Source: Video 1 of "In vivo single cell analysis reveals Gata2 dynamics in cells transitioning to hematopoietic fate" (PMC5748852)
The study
The authors image living slices of mouse embryos to follow expression of the transcription factor Gata2 in single cells of the dorsal aorta, around embryonic day 10, the stage when this vessel produces blood cells.

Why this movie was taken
It is one of three example time-lapses of Gata2Venus reporter embryos (otherwise functionally normal for Gata2). Slices 150 µm thick were cut across the trunk, embedded in agarose and kept at 37°C in culture medium. Green is Venus, a short-lived fluorescent protein made from the Gata2 locus, so brightness reports Gata2 expression; grey appears to be the transmitted-light image. Slices in this study were usually also labelled for CD31 (endothelial and blood-cluster cells) and ckit (blood-cluster cells), but neither colour is evident in the two frames seen. Confocal, one frame every 15 min; the printed clock (hours:minutes) runs from 00:00 to 07:45. The white arrow marks a cell the authors point out. Scale and exact embryo stage are not given for this file.

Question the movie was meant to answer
What happens over time to the shape, position and Venus signal of reporter-expressing cells, especially the arrowed one?

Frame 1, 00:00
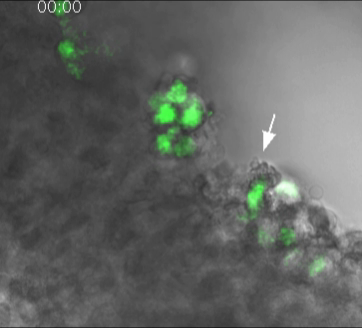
The dorsal aorta of the mid-gestation mouse embryo makes blood from its own lining. Known from other work, some flat endothelial cells become haemogenic, round up, lose their junctions with neighbours and bulge into the lumen (endothelial-to-haematopoietic transition), where they form clusters that include the first haematopoietic stem cells and their precursors. Gata2, with Runx1, is required to generate these stem cells from haemogenic endothelium [PMC6490701]. Because Venus is short-lived, its brightness should follow falls as well as rises in Gata2 expression, with a lag of hours, so the film can ask whether single cells hold a steady level or vary as they change identity.

At the start, reporter cells already differ in level and shape. About half a dozen Venus-positive cells, mostly rounded, crowd together at the edge of the clear space, probably the aortic lumen, and look like a blood cluster, although no ckit signal confirms this. The arrow points at a granular, knobbly cell that already bulges from the luminal surface and carries almost no Venus. Directly beneath it lies a bright, elongated cell seated in the wall, as expected of an endothelial cell that has not rounded up. The bulge may be a separate cell or the luminal part of this one. A neighbour bordering the lumen also carries Venus, though much of its brightness is transmitted light, and several deeper cells are dimmer, either expressing less Gata2 or lying out of focus.

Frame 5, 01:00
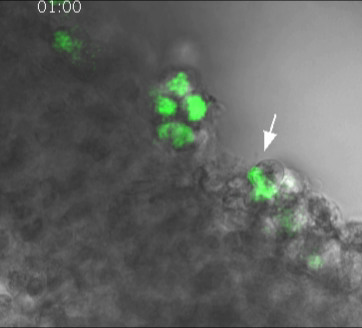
The arrowed cell is blebbing at the luminal surface and gaining Venus. It is knobbly at 00:00-00:15, extends one small bleb at 00:30, and by 00:45 a wide clear swelling covers it, which lies on the opposite flank at 01:00. Moving blebs suggest cortical pressure in a contractile, weakly anchored cell, and zebrafish cells leaving the aorta also bleb, on their basal side [PMC6105311]; a dying cell could bleb too.

Its Venus is nearly absent at the start, appears at its base from 00:15 and fills its lower half by 00:45. At 01:00 the signal runs without a break into the bright cell below, giving two lobes. The reporter could be rising in a separate cell, or the wall cell could be pushing its contents into the bulge. The wall cell is also remodelling: its trailing process is still visible at 00:15 but gone by 00:30, and its body turns and shortens without leaving the wall.

The neighbour bordering the lumen loses most of its Venus within the hour while staying bright in transmitted light, probably too fast for reporter turnover alone; focus shift or leakage from a damaged cell is likelier. The presumed cluster stays together and Venus-positive, so signal is not falling everywhere.

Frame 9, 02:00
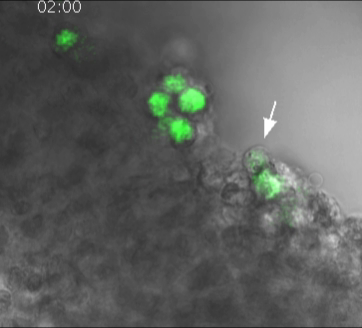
The arrowed cell is pushing out of the wall, becoming a rounded body on the luminal surface joined at its base to the brighter partner still seated in the wall. From 01:15 dim, grainy Venus fills its round outline, so the earlier clear blebs probably belonged to this Venus-positive cell rather than to an unlabelled neighbour. By 02:00 it has moved lumenward by about a third of its diameter, while the partner holds its place and changes from a wedge to a broader, rounder shape.

Rounding and bulging fit endothelial-to-haematopoietic transition. Two overlapping cells look likeliest, but an unequal division or one constricting cell remains possible; no mitotic figure is visible. Venus in the luminal body halves between 01:15 and 02:00. Swelling could dilute it at first, yet the body is smaller by 01:45 without brightening. Reporter turnover after falling Gata2 expression, leakage from a damaged cell or movement out of focus could contribute, and its dark granules keep cell death possible.

The cluster stays together with most cells bright, which argues against general bleaching. Its lowest signal, two dim lobes at 01:00, becomes one brighter cell by 01:15, while the uppermost cell begins to dim from 01:45.

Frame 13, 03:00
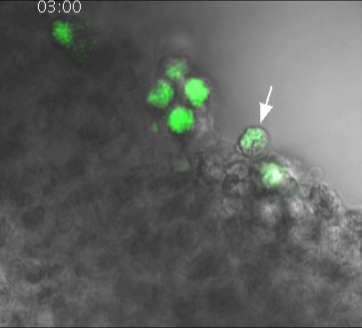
The arrowed cell is completing its rounding and moving out of the wall, the step expected when endothelial-to-haematopoietic transition ends with a cell attached only loosely. At 02:15-02:30 its outline is uneven and still touches the brighter partner; by 02:45 it is a larger, smooth sphere with a Venus-free gap between them, having shifted lumenward by about a third of its diameter since 02:00. It remains close to the luminal surface, so release is not shown. Actomyosin tension and loss of junctions probably drive this. The partner stays in the wall and compacts, making two separate cells likelier than one constricting cell, though earlier division remains possible.

Venus in the arrowed cell is lowest at 02:15-02:30, roughly doubles at 02:45 and is patchy but still bright at 03:00. Retained reporter, a sharp cell edge and fewer dark granules weaken the earlier leakage and death readings. The gain could reflect renewed Gata2 expression, but it begins in the same frame as the jump in shape and position, when the lowest cluster cell also brightens, so movement into focus may contribute. The cluster stays together while its levels diverge: the uppermost cell goes on dimming and the lowest ends brighter.

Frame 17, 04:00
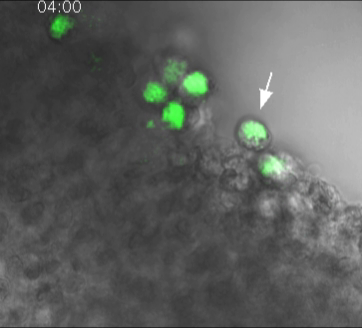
The arrowed cell has finished rounding but stays loosely held at the wall. It keeps a sharp, spherical outline and a nearly unchanged spacing from its in-wall partner, so the hour shows no further exit and no release. Its cortex and interior remain active: a Venus-poor crescent lies on the lumen-facing side at 03:15, a small bleb appears there at 03:30 and is gone by 03:45, when the cell is more compact. By 04:00 Venus is concentrated on the luminal side, with a granular, Venus-poor zone toward the wall. The cell or its contents have probably rotated, though vacuoles could also exclude the reporter. Transient blebbing with an intact outline fits a contractile, weakly anchored cell better than death.

Venus stays above its 02:45 level, but unevenly: it is high at 03:15, falls by about a third at 03:30 and is highest for the hour at 03:45, while neighbours do not brighten in parallel. The sustained gain is consistent with renewed Gata2 expression, but swings of this size within 15 minutes are too fast for gene expression, so shape and cell-specific focus also affect the signal. The four cluster cells reshape but stay together; only the uppermost ends clearly dimmer.

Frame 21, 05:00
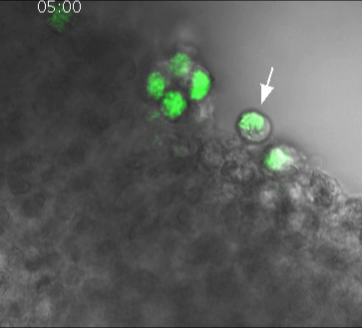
The arrowed cell is probably turning in place, as a rounded cell held by only a weak attachment could. Its Venus-rich part faces the lumen at 04:00, the wall at 04:15-04:30 and the lumen again by 04:45-05:00, while the cell stays spherical and beside the same stretch of wall. Dark granules change sides too, supporting rotation, although movement of the contents inside a stationary cell is possible. The cell is not released.

The persistent Venus-poor zone is unexpected for a soluble reporter, which should spread through the cytoplasm. A vacuole or fluid-filled swelling probably excludes it, so stress remains possible despite the intact outline. Venus stays strong but does not clearly rise further, so any renewed Gata2 expression seems to have levelled off.

The in-wall partner becomes rounder and brighter, consistent with rising Gata2 or a change in focus. The four cluster cells rearrange around a Venus-free centre but stay together, while a distant deep cell dims, perhaps by leaving focus.

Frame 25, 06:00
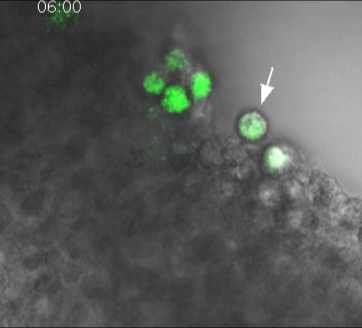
The arrowed cell evens out its interior for now, remaining a compact sphere against the same stretch of wall. Venus, confined mainly to the luminal half at 05:00, fills most of the cell by 05:15 as its wall side briefly tapers. A Venus-poor crescent remains on one flank at 05:30-05:45, and by 06:00 the reporter is nearly uniform. The earlier swelling or bleb was probably reabsorbed, so a lasting vacuole and progressive stress now look less likely, although rotation of the Venus-rich side into focus could look similar.

Venus is less intense than in its earlier concentrated patch, while its total over the cell falls only by about a tenth. Spreading of the same reporter through the cell could explain most of this, so the frames do not establish falling Gata2 expression.

The in-wall partner draws in its pointed side and rounds up without leaving, perhaps starting the same transition. The four cluster cells stay together; the uppermost ends dimmer while the lowest stays bright, so any change is cell-specific, in expression or focus.

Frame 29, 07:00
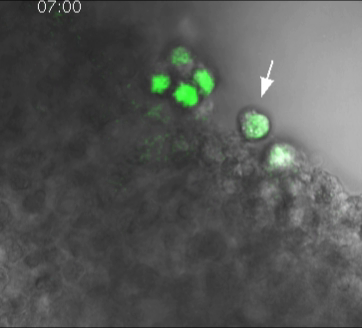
The arrowed cell holds at the rounded, loosely attached stage. It stays spherical beside the same stretch of wall and the same partner, so seven hours in there is still no release. Inside, it remains dynamic: Venus surrounds a darker granular centre at 06:15, then a grainy Venus-poor zone occupies one flank from 06:30 and narrows to a rim by 07:00. Slow turning or shifting vesicles probably explains this, and mild stress remains possible. Venus is kept and perhaps slightly stronger by 07:00; because the reporter is short-lived, Gata2 is probably still being expressed.

The partner stays in the wall with little change in width and slightly less intense signal, so it does not clearly advance through the same transition. The lowest cluster cell moves toward its lumen-side neighbour and the central gap narrows, suggesting adhesion or active crawling. The uppermost stays dimmer. The distant deep cell nearly vanishes by 06:15, too abruptly for turnover alone, so focus is likelier.

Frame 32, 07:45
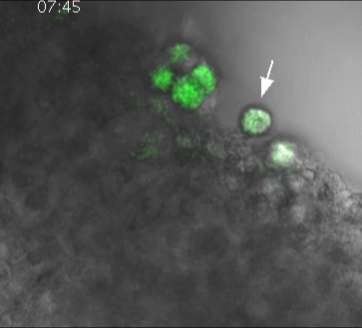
The arrowed cell ends the film rounded and loosely held at the wall, with little further change in shape or position. It stays spherical with a sharp edge, and its small shift is shared by the surrounding tissue, so release is still not shown. Its Venus-poor zone gives way to a darker centre at 07:15, reappears on the partner-facing flank at 07:30 and is replaced by grainy, near-uniform signal at 07:45. Continued turning or vesicle movement probably explains this.

The lowest cluster cell broadens against its lumen-side neighbour until their Venus signals meet, suggesting adhesion, though overlap in depth is possible. The arrowed cell has lost about a fifth of its 07:00 Venus by 07:45, and several cluster cells look broader and dimmer in that last frame too, which suggests a focus shift more than coordinated loss of Gata2 expression.

Over the whole film, the arrowed cell goes from a blebbing, Venus-poor bulge to a smooth Venus-positive sphere beside the wall, which fits the late steps of endothelial-to-haematopoietic transition. Its Venus rises in the first hour, dims as it rounds, then recovers and persists, consistent with fluctuating Gata2 expression, but one cell without a focus control or confirmed blood-cell identity cannot prove either.

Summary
The embryonic aorta makes blood by turning wall endothelial cells into round cells that leave the lining, a step known from other work to need Gata2 [PMC6490701]. In this slice the arrow starts on a granular, blebbing cell that already bulges into the presumed lumen with almost no Venus (00:00), above a bright, elongated cell in the wall. Venus appears in the bulge from 00:15 and is clear by 00:45, while the wall cell loses its trailing process and stays seated as an in-wall partner. From 01:15 to 02:30 the arrowed cell rounds, dims and moves lumenward, and by 02:45 it is a smooth sphere separated from the partner by a Venus-free gap. Actomyosin tension and loosening junctions probably drive this. Its Venus recovers from 02:45, is strongest at about 03:45-04:30, then declines modestly but persists to 07:45. The cell stays against the same stretch of wall, so release is not shown. The partner rounds without leaving. Four main cells of the presumed cluster stay together and Venus-positive while rearranging; the uppermost dims from about 01:45 and the lowest brightens by 02:45. Several deeper cells near the arrowed cell lose their signal by 02:45, through lower expression or focus change.

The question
The movie answers partly. Shape and position are fairly clear once the common drift of the tissue is discounted: the arrowed cell goes from a blebbing bulge (00:00-01:00) to a rounded body (01:15-02:00) to a sphere on the luminal surface (02:45), moving lumenward by about two-thirds of its diameter from 01:15, then holds there until 07:45. Its identity before 02:00 is less certain, because it overlaps the bright wall cell: the bulge may be a separate cell, as looks likelier, or the luminal part of that cell. Venus goes from almost absent to present (00:15-00:45), dims (01:15-02:30), recovers (02:45-04:30) and persists with changing distribution. This fits fluctuating Gata2 expression during endothelial-to-haematopoietic transition, and other cells vary out of step. However, focus, cell thickness and reporter lag are uncontrolled, some frame-to-frame swings are too fast for gene expression, the brightest signal is clipped, and no visible marker confirms blood identity, so the fluctuation is suggested, not proven.

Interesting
1. The arrowed cell rounds within about three hours, then stays beside the wall for nearly five. A residual tether may hold it, or the slice may lack the blood flow that would detach it; in zebrafish, stopping flow disturbs the actin and the direction of emergence [PMC6105311]. The pause is clear; its cause is a guess. Junction and actin reporters, with and without perfusion, would test this.

2. A Venus-poor zone repeatedly appears, moves and disappears inside the rounded cell (03:15-07:45). It could be a vacuole, the nucleus or shifting vesicles in a turning cell, and stress is possible. I am moderately sure the zone is real. Membrane, nuclear and death dyes in fast three-dimensional imaging would distinguish these.

3. Faint, grainy Venus appears in the tissue beneath the cluster, behind the luminal surface, by 06:00 and is more extensive by 07:45. New cells may be switching on Gata2, or deeper positive cells may be drifting into focus. Confidence is low. Full-depth stacks with a constant second fluorophore, plus nascent Gata2 RNA imaging, would test this.

